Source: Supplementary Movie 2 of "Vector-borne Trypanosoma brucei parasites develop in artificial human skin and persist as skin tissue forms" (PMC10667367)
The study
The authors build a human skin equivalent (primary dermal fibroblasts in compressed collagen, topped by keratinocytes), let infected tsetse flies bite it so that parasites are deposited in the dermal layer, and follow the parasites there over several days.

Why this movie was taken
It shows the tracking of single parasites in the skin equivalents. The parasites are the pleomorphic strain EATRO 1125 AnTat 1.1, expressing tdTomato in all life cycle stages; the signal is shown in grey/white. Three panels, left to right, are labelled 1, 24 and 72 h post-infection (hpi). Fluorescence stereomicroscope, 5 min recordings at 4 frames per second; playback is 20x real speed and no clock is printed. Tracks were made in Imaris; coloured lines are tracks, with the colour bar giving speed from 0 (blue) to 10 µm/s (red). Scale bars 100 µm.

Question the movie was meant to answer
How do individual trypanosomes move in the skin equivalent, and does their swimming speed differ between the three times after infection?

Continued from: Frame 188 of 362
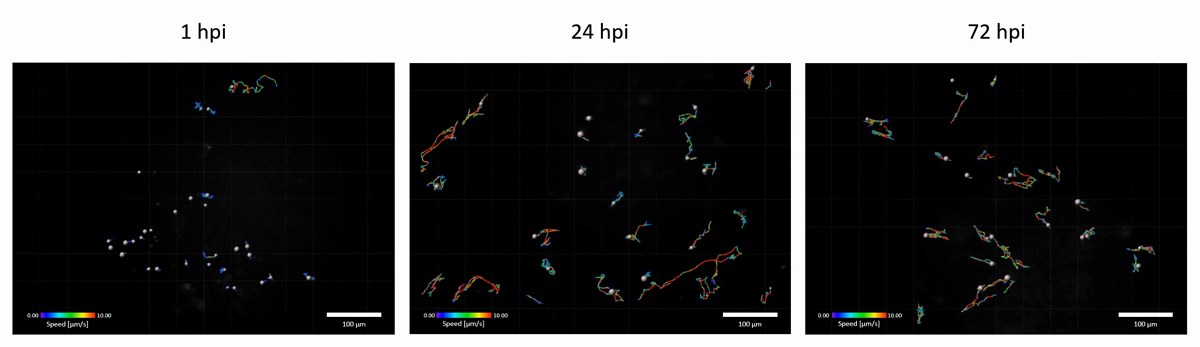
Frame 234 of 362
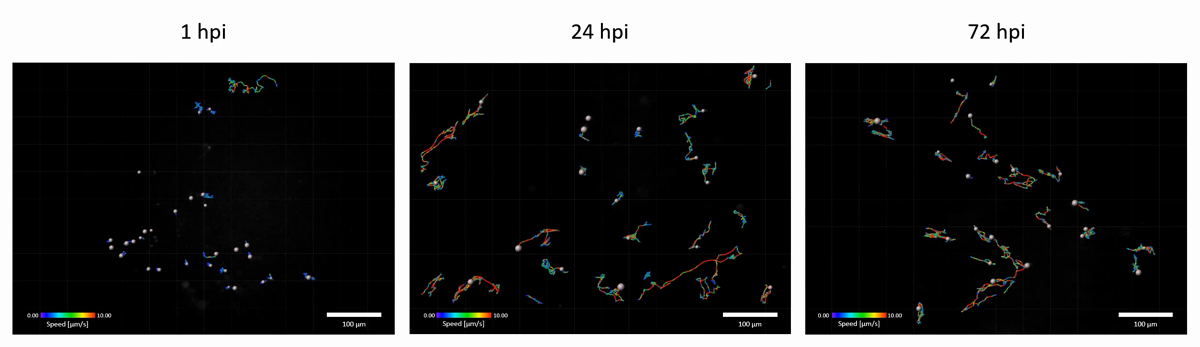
Trypanosomes at 72 hpi show that a long stall need not mean a dead end. Over about 37 s (estimated from playback rate), the two lower-field cells draw within about 13 µm of each other and linger. In the last 6 s or so they part: one dashes about 35 µm across new matrix, near the top of the speed scale, to the far end of another parasite's old track, while its neighbour retreats some 20 µm. The first probably found a gap linking two collagen passages; a change in flagellar beating could also have freed it. Another parasite comes into view, runs about 45 µm in roughly 12 s, then stops for the remainder. A shuttler creeps about 50 µm across its worn track before slipping back.

At 24 hpi, one cell bursts roughly 40 µm beyond its earlier path in about 10 s and then stalls, and two others edge 15 to 20 µm into new ground, while most stay within explored space. The 1 hpi cells gain almost no distance, and the lone swimmer loses its marker, so the contrast with the later parasites persists among the cells that can still be followed.

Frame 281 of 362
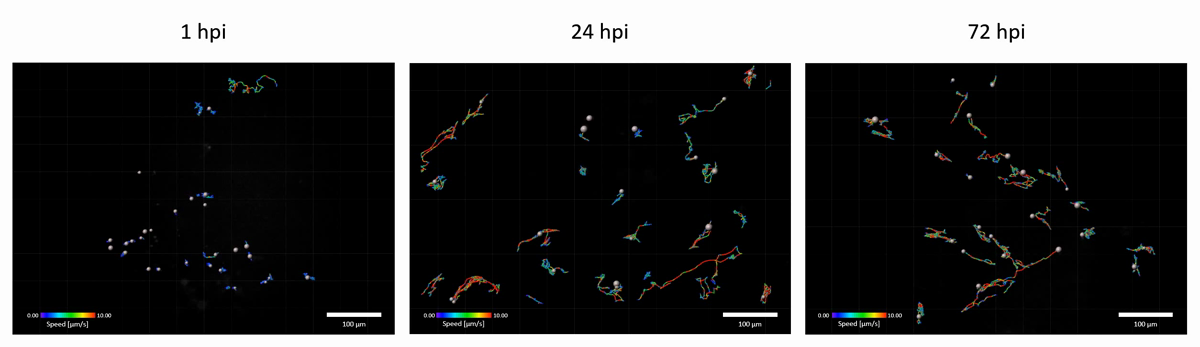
Trypanosomes at 72 hpi now turn stopping points into departure points. Over about 38 s (estimated from playback rate), the lower-field parasite near the end of its track pushes out slightly, lingers, then swims some 55 µm into new matrix in about 13 s, averaging roughly 4 µm/s, before slowing. A nearby cell instead swims about 45 µm back through its path in the first 6 s or so and then stays there, while another creeps about 40 µm at only 1 µm/s along a worn route. Such a range of speeds within one area probably reflects both beat pattern and how tightly the collagen grips each body. The recent arrival higher in the field retreats about 25 µm, then returns, so its passage is open both ways.

At 24 hpi, the cell that burst out and stalled has returned roughly 45 µm, again making its stop temporary, and another slowly extends into new ground. The 1 hpi parasites still gain almost no distance.

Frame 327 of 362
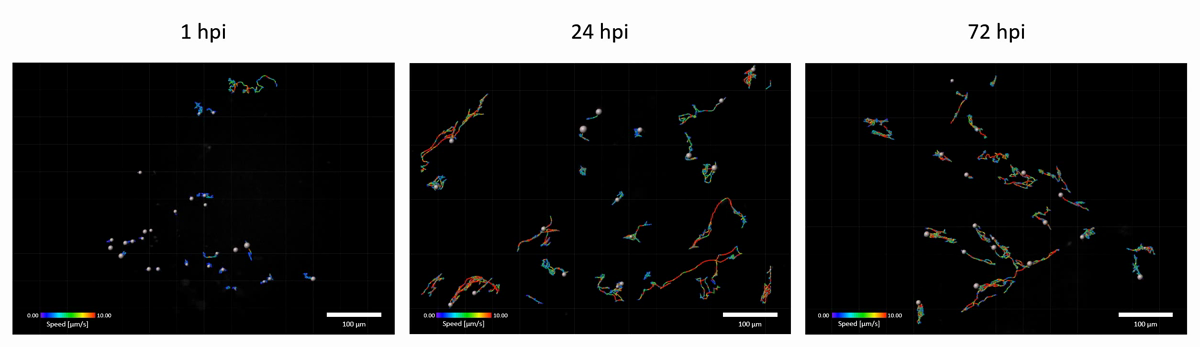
Trypanosomes at 24 hpi are still capable of sustained fast swimming late in the recording. The cell that had been extending slowly sprints about 100 µm along a bent path within roughly 15 s (estimated from playback rate), at 6 to 7 µm/s, and slows on reaching ground where another track had ended. The continuous bend suggests persistent beating with the collagen guiding direction. It then loses its marker, by leaving focus or fading.

Another 24 hpi parasite leaves the area it had been searching and covers about 95 µm in some 20 s, bridging unexplored matrix into the passage left by the early long runner. Different parasites can thus come to use the same route. The elongated cell, anchored within a few micrometres for over four minutes, begins to creep and gains about 20 µm at little more than 1 µm/s. Its signal has dimmed, so drift of the spot fit cannot be excluded, but the steady course suggests that it has come free.

At 72 hpi, the recent lower-field explorer holds its advanced position, backs about 55 µm along its new path, then stops, so that passage remains open behind it.

The 1 hpi cells remain nearly fixed, and their lone swimmer still has no marker.

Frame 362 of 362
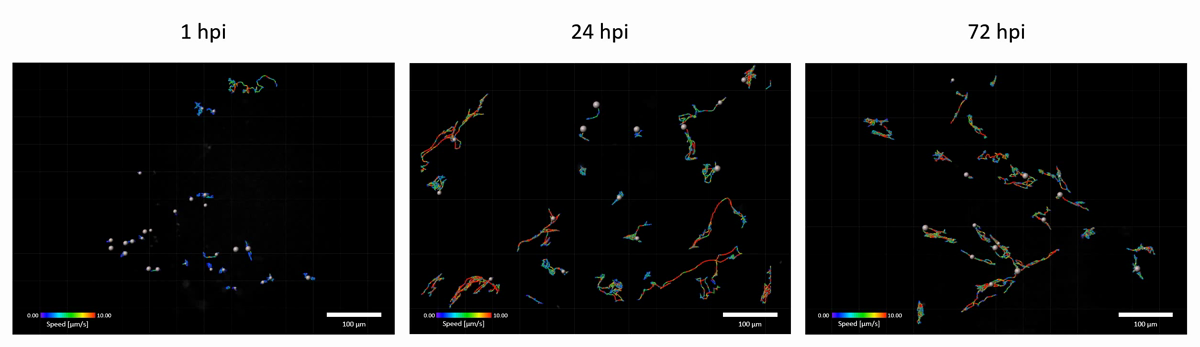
At 24 hpi, trypanosomes are still testing alternative routes as the recording ends. Over about 28 s (estimated from playback rate), one swims some 40 µm into new matrix along one arm of a fork, backs out, tries the other arm within about 5 s, then returns toward the fork. Repeated reversals with small changes of heading would let a cell sample branching collagen pores. Another shuttles twice over about 20 µm, then pushes beyond its old end to a neighbour's track, probably through a connecting gap.

At 72 hpi, the lower-field cells make short returns of about 25 µm, while several others barely shift or lose their markers.

The 1 hpi cells stay nearly fixed. Overall, the tracks show slow, local movement at 1 hpi, with faster, intermittent swimming at 24 and 72 hpi and the longest runs at 24 hpi. Parasite development or matrix differences could explain this; single fields cannot separate them.

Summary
Trypanosomes swim with a flagellum attached along the body, which in other work usually pulls them tip first and can reverse its beat to drive them backward (PMC4752354). In this collagen dermis, swimming is intermittent: cells stall, dash, turn back and set off again. Times are estimated from the playback rate. At 1 hpi most parasites barely travel for the whole 5 min, although one swims about 25 µm by 25 s, already with steps near 9 µm/s, and a second, inside the main group, dashes about 23 µm at roughly 140 to 155 s. At 24 hpi, local shuttling gives way to long runs: one cell covers roughly 100 µm by about 70 s, and later turns back beside its path and leaves it through a side branch. Another sprints about 100 µm along a bent path between roughly 235 and 250 s, and a third crosses about 95 µm into an earlier runner's passage by about 270 s. At 72 hpi, parasites mostly dash and retreat over 10 to 50 µm, with a new 55 µm run by about 235 s. Collagen probably both guides and stops them, but fibres and flagellar beats are unresolved. In mouse dermis, trypanosomes embedded among collagen bundles likewise showed restricted back-and-forth movement (PMC4956260).

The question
The movie answers this partly. Parasites move by stop-and-go swimming with frequent reversals, and speed clearly differs between 1 hpi and the later times. By frame 84, most 1 hpi tracks are short and slow, while many at 24 and 72 hpi contain segments near the top of the speed scale; frames 186 and 362 keep this contrast. Following the marked spots, the median net displacement over 10 s is about 1 µm at 1 hpi and about 4 µm at both 24 and 72 hpi, and cells gain more than 10 µm in about 2%, 21% and 24% of such windows. The longest runs are at 24 hpi, but 24 and 72 hpi otherwise overlap, so a difference between them is not supported here. Each time has one field, movement in depth is missed, and fluorescence fades through the recording, so late gaps in tracking need not mean that a cell left focus. The cause, parasite development or local matrix, remains open.

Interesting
1. Parasites repeatedly retrace their paths at 24 and 72 hpi (frames 122, 186, 362). This could mean confined passages used in both directions. The retracing is clear; the cause is uncertain. Imaging collagen by second-harmonic generation together with a flagellar label at high speed would separate beat reversal, whole-cell turning and guidance by fibres.

2. At 1 hpi one parasite swims repeatedly and a second dashes once, while most neighbours stay nearly fixed (frames 29, 84, 186). Metacyclics may activate at different times, or some may be trapped. The difference is clear, though it rests on two cells, and both reach speeds in the range of the later parasites. Continuous imaging from 1 to 24 h with a stage reporter, or releasing cells by collagenase, would test this.

3. Parasites come to use each other's ground: at 72 hpi one crosses to another's old track (frame 234), and at 24 hpi one bridges into an earlier runner's passage (frame 327). Shared collagen grain could channel them, or cells could widen paths for others. I am moderately sure of the shared routes and unsure of path widening. Aligned versus random collagen, with fibre displacement measured after each passage, would test both.

